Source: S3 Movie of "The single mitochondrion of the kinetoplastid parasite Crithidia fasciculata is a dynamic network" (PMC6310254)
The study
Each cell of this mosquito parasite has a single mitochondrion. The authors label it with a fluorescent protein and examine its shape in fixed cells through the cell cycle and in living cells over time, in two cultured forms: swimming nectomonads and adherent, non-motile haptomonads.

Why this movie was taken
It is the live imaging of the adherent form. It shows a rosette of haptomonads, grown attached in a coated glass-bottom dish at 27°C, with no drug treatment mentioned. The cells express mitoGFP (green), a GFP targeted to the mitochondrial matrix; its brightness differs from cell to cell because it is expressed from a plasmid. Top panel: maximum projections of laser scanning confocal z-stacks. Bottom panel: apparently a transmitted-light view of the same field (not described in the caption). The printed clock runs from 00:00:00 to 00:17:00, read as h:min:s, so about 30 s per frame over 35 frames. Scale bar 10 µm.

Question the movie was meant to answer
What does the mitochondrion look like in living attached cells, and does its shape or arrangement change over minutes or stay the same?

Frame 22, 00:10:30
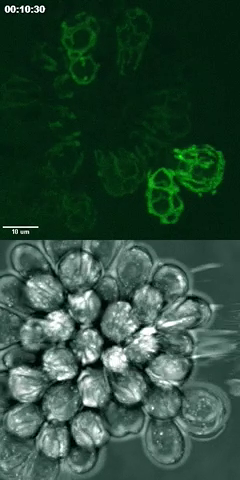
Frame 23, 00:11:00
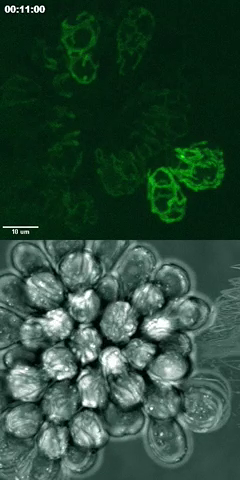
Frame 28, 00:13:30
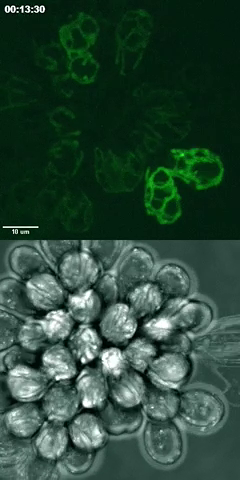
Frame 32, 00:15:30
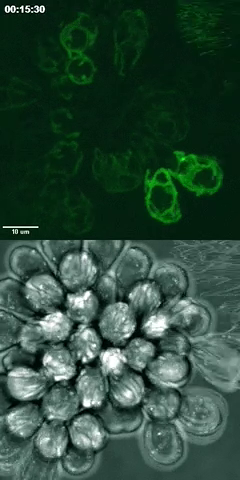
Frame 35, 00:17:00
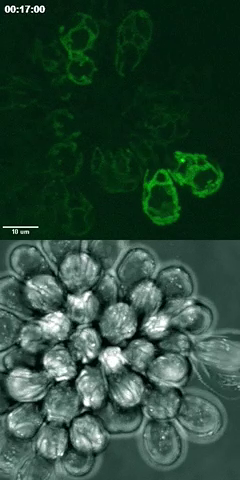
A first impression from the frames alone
Small openings shrink away while large neighbours grow, like coarsening of a foam or ring closure in ER networks. In the thick-tubuled cell the outer compartment contracts to a small terminal ring by 00:15:00 and is gone by 00:15:30, while the inner compartment enlarges. In the other rim cell one opening expands gradually from 00:06:00 to 00:08:30 as its neighbour shrinks almost to nothing. Loss of openings by contraction differs from strands snapping, and suggests tubule tension with sliding junctions. Ring closure by sliding junctions is known in ER networks; applying it to this mitochondrion is inference.

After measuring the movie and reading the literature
Parasite mitochondrion's holes close; foam-like coarsening unproven
In a mosquito parasite's netlike mitochondrion two holes really do close as their neighbours grow, but in only one of the four cells tested did the smaller of two touching holes tend to lose, so the events are best read as the to-and-fro remodelling the authors already described, with foam-like coarsening neither shown nor fully excluded.

Each attached Crithidia cell holds one mitochondrion drawn out into a cage of tubules. The reader saw openings in this cage close while large neighbours grew, and proposed tension-driven coarsening like a foam. The mechanism cannot be tested here: there are no stacks, no cutting, and only one view every 30 s.

Both closures are in the pixels. In the thick-tubuled cell the outer opening falls from 17.0 µm² (frame 29) to two fragments near 2 µm² (frame 31) and a hazy slit, while the inner one grows to 37. In the top cell one opening grows from 16.7 to 22.8 over frames 13-18 as its neighbour falls from 8.3 to about 2.5.

The rule fits one of the two. The thick cell's outer opening was the largest in its cell when it began to close, and had inflated from 3.4 to 18.9 just before. In the top cell the loser was smaller than the winner, although a still smaller opening beside the same winner persisted for nine minutes.

Measurements on coarsening are mixed. Across all openings, change does not depend on size in any of five cells, at any segmentation setting in the two S3 cells. Among touching pairs, the smaller one loses more often in one of four cells, the top cell (33 of 49 at the middle setting, p 0.03, uncorrected), but not in the thick cell, nor in one cell each of S6 and S7. Mean opening area also drifts upward in both S3 cells. In matched simulations the size test finds strong coarsening in 7-10 of 10 runs but weak coarsening in only 2 of 10. So strong coarsening is unlikely, and weak coarsening is open.

What is seen directly in the thick cell is exchange: touching openings trade area at all four settings, though the top cell shows no significant trade, and the network outline also grew, so exchange is not the whole gain. The partition forks at frame 30 and the main loss follows in one frame, so breakage with re-fusion is as possible as sliding. In-plane drift is too small to explain it; tilt is untested.

The source paper already reports this biology: fusion, fission, sliding and budding, with Fig 5A arrows on both cells, ending at 13:00, before the closure. Loop closure under tension, with the foam comparison, is established for the ER. What remains new is a measurement of opening areas, mostly negative. I put ordinary reversible remodelling at about 65% and some form of coarsening at about 15%.

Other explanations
1. Foam-like coarsening or steady-state 'active liquid network' (tension closes loops, new partitions renew them): about 15%. For: 1 of 4 cells in the pair test; rising mean area; S4's net. Against: 0 of 5 cells in the size test; the main event began with the largest opening; 2-4 µm² openings in the top cell persist 9-17 min. Strong coarsening is unlikely (detected in 7-10 of 10 simulations); moderate or weak is not excluded (2-6 of 10).
2. Projection or tilt of the cell as sole cause: about 10%. Transmitted-light shift against f26 is up to 0.85 px to f31, then 1.2-2.5 px at f32-35 (0.3-0.7 µm). Outline overlap between frames 0.73-0.95, 0.89-0.94 across f29-32. In-plane drift is too small; tilt cannot be tested without the stacks.
3. Filling by sheet-like matrix: about 10% as main cause. Haze seen in the top cell f13-16 and the thick cell f31-35; does not by itself enlarge the neighbour.
4. Strand breakage versus sliding: a sub-question within the best reading, undecided. The partition forks at f30 and the main loss follows within one frame.

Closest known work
Nearest, opened: PMC6310254 (source). Same cells, same movie, same event classes including branch-point sliding and side-to-side fusion; does not measure openings. What is left as new is only the opening-area measurement and a mostly negative size test. Nearest for mechanism, opened (passages): PMC11494354, ER as an active liquid network: loops shrink and vanish by tension-driven junction sliding, compared with foams, balanced by new tubules; different organelle, 0.6 s frames. Abstracts only: PMC8741771 (froths and ER networks with mobile junctions are unstable under positive tension; keratin networks are not) and PMC3486901 (mitochondrial reticulum from tip-to-tip and tip-to-side fission/fusion). PMC11520290: title and opening only (C. fasciculata adhesion and differentiation).

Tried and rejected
Correlating change with starting area: rejected, because noise makes small openings appear to grow; replaced by midpoint area and a time-reversal null. First synthetic control without renewal emptied too fast; second (12 of 12 detected) lost too few links and overstated the power; replaced by a matched one. First pair count defined touching from the earlier frame only and gave a thick-cell excess of 20/29 at one setting; the time-symmetric version gives 23/36, p 0.21. The pair test itself is weak: in simulation p≤0.05 in 4 of 6 strong runs by the rounded values, 0 of 6 moderate, 2 of 6 weak, 0 of 6 without coarsening. S6/S7 projections are crowded (417 of 1,067 openings unlinked in S6), so their nulls are weak. My first verdict, 'not supported', was too strong and is withdrawn.

